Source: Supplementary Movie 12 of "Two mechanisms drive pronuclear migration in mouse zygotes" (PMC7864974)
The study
The authors inject mRNAs for fluorescent markers into mouse eggs, fertilise them in vitro, and film the live zygotes by confocal microscopy to ask how the male and female pronuclei, which enclose the paternal and maternal chromosomes, move inside the cell. They test the roles of actin, microtubules and associated proteins.

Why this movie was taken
Spire2 is an actin nucleation factor, and here it is overexpressed as EGFP-Spire2 (green). H2B-mCherry (magenta) marks DNA. The zygote also contains oil droplets, used as inert objects of roughly pronuclear size; the droplets are not labelled in the frames. Fluorescence is a maximum intensity projection of 13 slices, 5 µm apart, shown with a grey transmitted-light image. Single panel, one zygote in the centre. The printed clock counts from pronuclear formation (0 h) and runs to 3.75 h over 16 frames, so about 15 min apart. Scale bar 10 µm.

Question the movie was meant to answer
Do oil droplets change position in a zygote overexpressing Spire2, and does any movement relate in place or time to the Spire2 signal?

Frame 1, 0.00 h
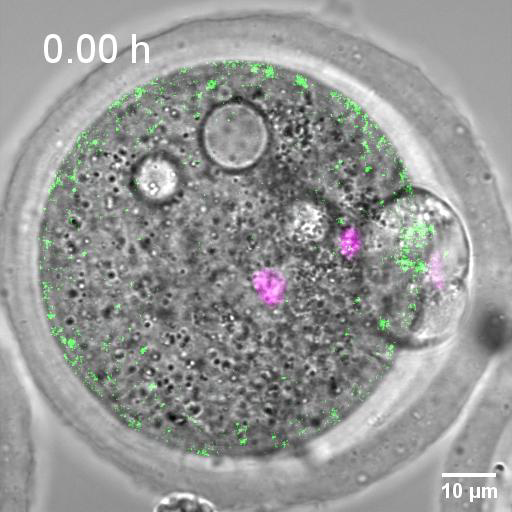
This is a fertilised mouse egg just after meiosis, when the two parental genomes sit in separate pronuclei that must come together near the cell centre. Microtubules, with dynein, and actin can both contribute to that movement. Spire2 nucleates actin filaments; in mouse oocytes it works with formin-2 on Rab11a-positive vesicles, building a dynamic cytoplasmic actin mesh whose activity can push large objects around. An oil droplet has no nuclear envelope or specific motor attachments, so its drift would report forces acting non-specifically through the cytoplasm. Overexpressing EGFP-Spire2 asks whether such forces move it, and whether Spire2 gathers where or when it moves.

At pronuclear formation, the H2B-mCherry-marked chromatin forms two compact masses. The smaller lies beside the polar body, so it is probably maternal; the larger, nearer the centre, is probably paternal. The polar body carries its own fainter H2B signal. Two smooth, dark-rimmed spheres, about 12 and 8 µm across, are probably the droplets, and both lie off-centre; a granular body near the presumed maternal chromatin is less certain. EGFP-Spire2 is concentrated in cortical patches and around the polar body, with only sparse puncta inside, some of which may be cortical signal projected from above or below. No Spire2 coat surrounds either droplet. One frame cannot show movement, so these positions are the baseline.

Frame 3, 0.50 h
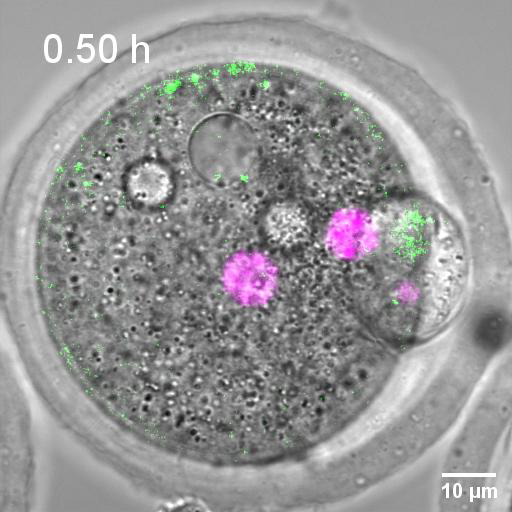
Both pronuclei are swelling as their envelopes import protein and the chromatin decondenses. The H2B-mCherry masses grow from about 5–7 µm to 10–11 µm and brighten, probably through continuing import of newly translated H2B. The presumed maternal mass has nearly caught up in size and stays by the polar body, while the presumed paternal one moves roughly 4 µm toward the cell centre.

The larger droplet also moves about 3 µm, some 2 µm of it inward and mostly in the second quarter-hour, so an object without a nuclear envelope changes position. The smaller droplet shifts only 1–2 µm and does not approach the centre. The granular body moves about 4 µm, mostly inward. Some rotation or shift in depth probably contributes, since the larger droplet's rim and the polar body change appearance.

EGFP-Spire2 thins around much of the cortex, leaving patches in two places: on the side nearest the larger droplet and, still the largest, beside the polar body. Two puncta overlie the droplet's inward edge but form no coat, and projection may place them there, so a link with Spire2-driven actin remains unproven.

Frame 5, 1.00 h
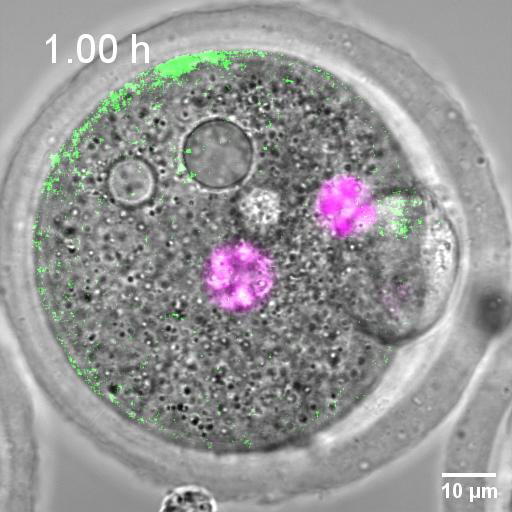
The zygote moves the larger droplet about 3 µm farther inward, almost all in the second quarter-hour, while EGFP-Spire2 builds up at the nearest cortex. Scattered patches there fuse into a dense band before that step, then extend along the cortex past the smaller droplet. This order fits Spire2-nucleated actin pushing objects off the cortex. However, the smaller droplet slides about 4 µm along the cortex and even about 1 µm outward despite facing the same band, so cortical Spire2 alone does not predict movement. A few Spire2 puncta lie first at the larger droplet's inward edge, then at its flank, without forming a coat.

The granular body travels farthest, about 5 µm. It, both droplets and the presumed maternal pronucleus all turn the same way around the cell centre, so the contents probably rotate somewhat, although rotation would not explain the larger droplet's inward step.

The presumed paternal pronucleus stays near the centre and swells to about 13 µm. The two pronuclear centres are now about 24 µm apart, up from about 17 µm at pronuclear formation, so the parental genomes have not begun to converge. Both pronuclei hold several rounded, H2B-bright bodies, probably nucleolus precursor bodies taking up excess H2B; mouse pronuclei first form several small ones [PMC6101414].

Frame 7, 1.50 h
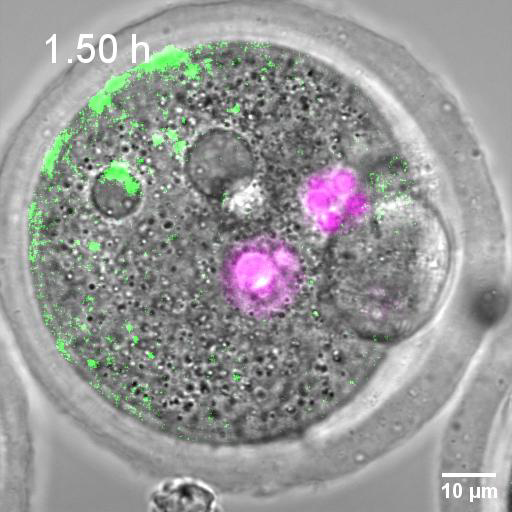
The zygote now concentrates EGFP-Spire2 at a droplet. A cluster appears beside the smaller droplet by 1.25 h, then forms a partial cap that stays with it as it moves about 3 µm away from the capped side. This fits Spire2-nucleated actin pushing from behind, although Spire2 vesicles could merely stick to the droplet, and projection could exaggerate contact. The droplet still travels along the cortex rather than inward. The larger droplet moves roughly 3–4 µm inward until it overlaps the granular body in projection, with small Spire2 clusters on its outer side. Because the two keep overlapping outlines, they probably lie at different depths. The cortical band spreads and breaks into segments while cytoplasmic puncta increase, perhaps through Spire2 vesicle release or clustering.

The presumed paternal pronucleus moves about 5 µm toward the maternal side, narrowing the separation by about 4 µm, without an obvious Spire2 cap. Its several H2B-bright bodies consolidate into one large and one smaller body, which fits nucleolus precursor bodies fusing, as they do in other mouse pronuclei [PMC6101414].

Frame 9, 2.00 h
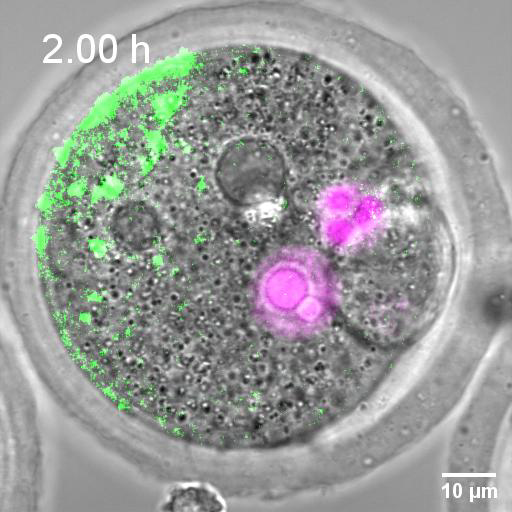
The zygote now shifts both droplets away from the Spire2-rich cortex. Corrected for the cell's small drift, the smaller droplet travels about 5–6 µm and turns inward, while the larger moves 4–5 µm toward the maternal side without getting much closer to the centre. They turn in opposite senses around the centre, which rotation in the image plane cannot explain but pushing or cytoplasmic flow from that region could. The smaller droplet's softer rim also suggests a depth change.

Its Spire2 cap breaks up by 1.75 h and clusters stay behind as it keeps moving, so stable sticking looks unlikely. The cortical band thickens, and aggregates build up beneath it in both quarter-hours, joining into one large patch by 2 h; both droplets were already moving, so this surge did not start their movement.

The presumed paternal pronucleus, now about 16 µm wide, shifts 5 µm the same way, moving farther beyond the centre toward the maternal side. This suggests shared forces, though microtubules may contribute. Its two sharp H2B-mCherry-filled spheres are probably nucleolus precursor bodies loaded with excess H2B.

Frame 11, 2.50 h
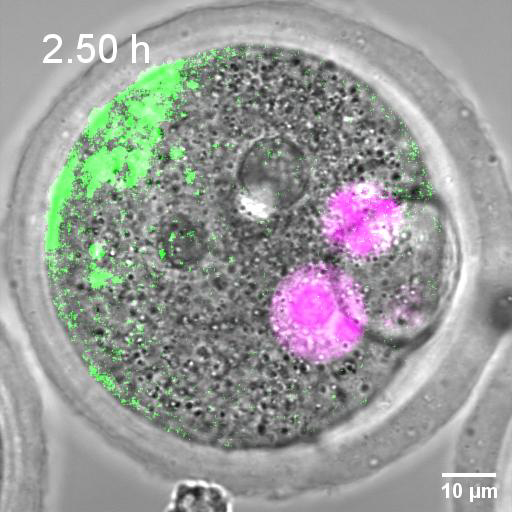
The zygote keeps carrying objects away from its Spire2-rich side, and the smaller droplet, nearest that side, travels farthest. Corrected for cell drift, it moves 7–8 µm, almost straight inward and mostly after 2.25 h. The larger droplet moves about 3 µm in two similar steps, still sideways rather than toward the centre. Meanwhile, scattered EGFP-Spire2 aggregates merge into a broad mass beneath the thickened cortical band, perhaps through clustering of Spire2-bearing vesicles.

The smaller droplet has no Spire2 cap behind it. A cluster ahead of it seems to stay put as the droplet passes, ending at its trailing edge, so pushing by an attached coat looks unlikely. An actin activity gradient or bulk flow fits better, though actin itself is not imaged.

The presumed paternal pronucleus swells to about 17–18 µm and moves some 4–5 µm farther off-centre, on a line pointing directly away from the Spire2 mass, until it abuts the polar body in projection. The maternal one also enlarges but barely moves, and their separation does not shrink. This resembles displacement away from the Spire2-rich side more than mutual attraction; some depth change also alters their texture.

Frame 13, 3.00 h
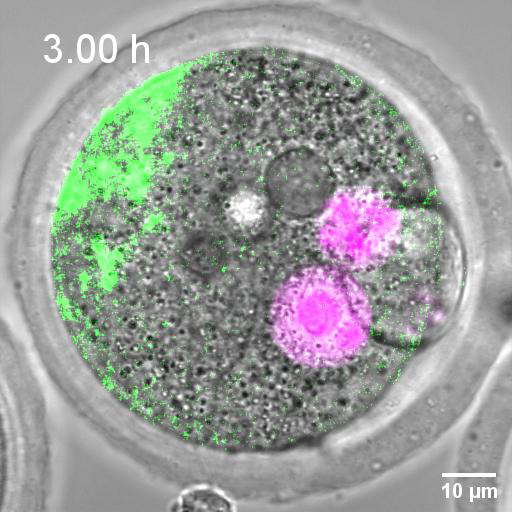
The zygote keeps driving both droplets away from its Spire2-rich side, but more slowly for the smaller one. Corrected for cell drift, the smaller droplet moves 3–4 µm inward, mostly before 2.75 h. The larger moves about 4 µm, mostly afterwards, to the presumed maternal pronucleus without nearing the cell centre. This again looks like directional displacement rather than centring.

The Spire2 cluster behind the smaller droplet is gone by 2.75 h, and only scattered puncta overlie it, so neither droplet needs a visible coat to move. The Spire2 mass fills in with the adjoining cortical band, whose end near the smaller droplet draws back as nearby clusters enlarge, perhaps because vesicles cluster. The granular body shifts 2–3 µm the opposite way, separating from the larger droplet, so uniform flow cannot explain everything, unless depth changes mislead.

Both pronuclei swell slightly and nearly touch in projection. The paternal one stalls while the maternal one edges away from the polar body, so local attraction or crowding may now outweigh displacement from the Spire2 side.

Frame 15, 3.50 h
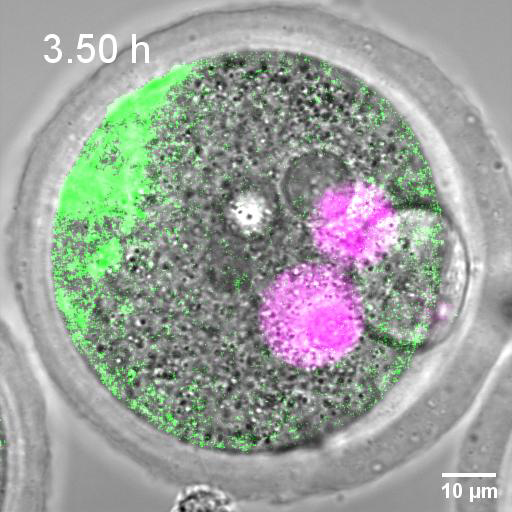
The zygote still carries both droplets away from its Spire2-rich side, but the pronuclei now move the opposite way. The smaller droplet goes about 4–5 µm inward, to some 6 µm from the cell centre, although its fading rim makes that estimate less certain and suggests a depth change. The larger moves 3–4 µm in two similar steps, farther from the centre and overlapping the presumed maternal pronucleus in projection, so it is displaced rather than centred.

The Spire2 mass becomes denser without advancing inward, while fine puncta spread around the cortex, perhaps as translation continues. A small cluster overlies the smaller droplet's leading side, again arguing against pushing by a trailing coat.

The paternal pronucleus comes back about 1.5 µm toward the centre, gradually over both quarter-hours, and the maternal one less than 1 µm. Their separation does not shrink, weakening my suggestion of local attraction; crowding or microtubule-based centring may contribute. The two H2B-filled bodies in the paternal pronucleus appear as one by 3.25 h, through fusion or overlap.

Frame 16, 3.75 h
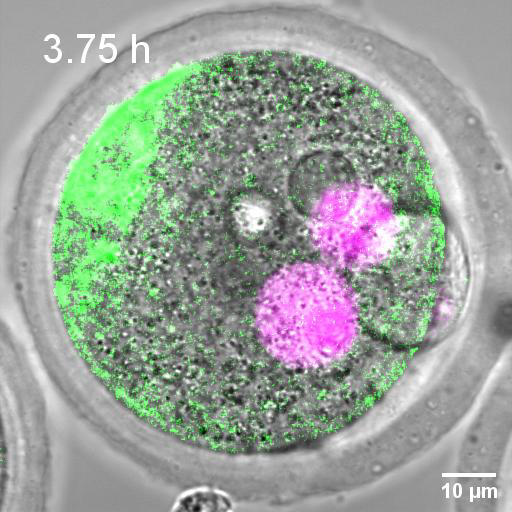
The zygote still moves its contents slowly, and this last quarter-hour is too short to show that they have settled. The larger droplet moves about 1 µm, still away from the Spire2-rich cortex, a little less than in the previous quarter-hours but close to its slowest earlier steps, and stays over the presumed maternal pronucleus. The smaller droplet is too faint to track reliably but has not clearly left the central region. The paternal pronucleus moves just under 1 µm back from the polar body, as fast as before and without obvious swelling, which weakly supports slow centring. The maternal shift is too small to interpret.

EGFP-Spire2 keeps rising. The mass smooths along its inner edge, and fine puncta spread through more of the cytoplasm and along the polar-body-side cortex, while the cluster over the smaller droplet disperses. More Spire2 does not bring faster movement, so amount alone does not set speed; distance, crowding or actin turnover may matter.

Over the movie, the smaller droplet slid along the cortex and then came in to the central region. The larger came in from about 23 to 14 µm from the centre by 2 h, then passed by and ended about 18 µm away, on the far side from the Spire2. Non-specific forces can move both; without actin imaging or a control zygote, Spire2's causal role stays open.

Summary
In a mouse zygote, actin and microtubule forces move the pronuclei through crowded cytoplasm. Spire2 nucleates actin filaments, in oocytes from Rab11a vesicles, and that mesh can push large objects. Oil droplets lack nuclear envelopes, so they report non-specific forces; in mouse oocytes such droplets are centred at speeds comparable to the nucleus [PMC7054987].

At 0 h EGFP-Spire2 was patchy, mostly cortical. By 0.75–1 h it formed a band on one side, roughly away from the polar body, and by 2–3 h a dense mass beneath it. The larger droplet went inward from about 23 to 14 µm from the centre by 2 h, then passed it at a distance and ended about 18 µm away. The smaller droplet slid along the cortex until about 1.5 h, then moved inward to about 9 µm by 3 h and some 6 µm by 3.5 h as it faded. Both pronuclei swelled. Their centres first separated from about 17 to 24 µm by 1 h, then closed to about 17 µm by 2 h. The presumed paternal one shifted toward the polar body from about 1 to 2.5 h and returned about 3 µm after 2.75 h. The larger droplet and this pronucleus were still moving about 1 µm per quarter-hour at the end.

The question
The movie answers partly. The droplets clearly change position: compare 0, 1, 2 and 3 h. Each ends roughly 17–23 µm from its start relative to the cell, against about 4 µm of zygote drift, and their opposite turning around 2 h rules out simple in-plane rotation.

The relation to Spire2 is in place more than time. From about 1.5 h both droplets move mainly away from the Spire2-rich side (2.00–3.50 h). Yet the larger moved by 0.5 h, before the band formed, the smaller first slid along the cortex, partly with a rotation shared by other bodies, and neither speeds up as Spire2 keeps rising after 3 h. The granular body, perhaps a third droplet out of focus, moved inward by 1.25 h and then shifted back toward the Spire2 side between 2 and 2.75 h, so the displacement was not universal. The cap on the smaller droplet (1.25–1.5 h) was transient. Cause is untested: actin is not imaged, and this movie has no control zygote. In another movie of the study, without Spire2 overexpression, a droplet beside the male pronucleus also leaves the cortex, so movement by itself does not require excess Spire2.

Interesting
Spire2 became strongly polarised at one cortical region. Clustered vesicles could create an actin activity gradient, or overexpressed protein may aggregate. The asymmetry is clear; its nature is uncertain. Image Rab11a and F-actin at several doses, including nucleation-dead Spire2.

The presumed paternal pronucleus was displaced past the centre, directly away from the Spire2 mass. The pronuclear separation ended near its starting value (roughly 17–19 µm), so their near-contact owes much to swelling. In two other Spire2-overexpressing zygotes of the study the pronuclei also moved far from a cortical Spire2 patch, and in one they reversed after Spire2 built up on the opposite side. Excess one-sided actin force may overwhelm centring, which in untreated zygotes already depends on an actin mesh [PMC4725770]. I am moderately sure of the displacement and unsure of its cause. Compare uninjected zygotes, and add cytochalasin or nocodazole midway.

H2B-mCherry filled several rounded bodies inside the paternal pronucleus by 1 h, two by 1.5–2 h, and apparently one by 3.25 h. Nucleolus precursor bodies may absorb excess histone; in mouse pronuclei they do fuse into a single one [PMC6101414]. The spheres are clear, their identity is probable, and the last fusion could be overlap. Co-label nucleoplasmin-2, image finer z-stacks, lower the H2B dose and photobleach.

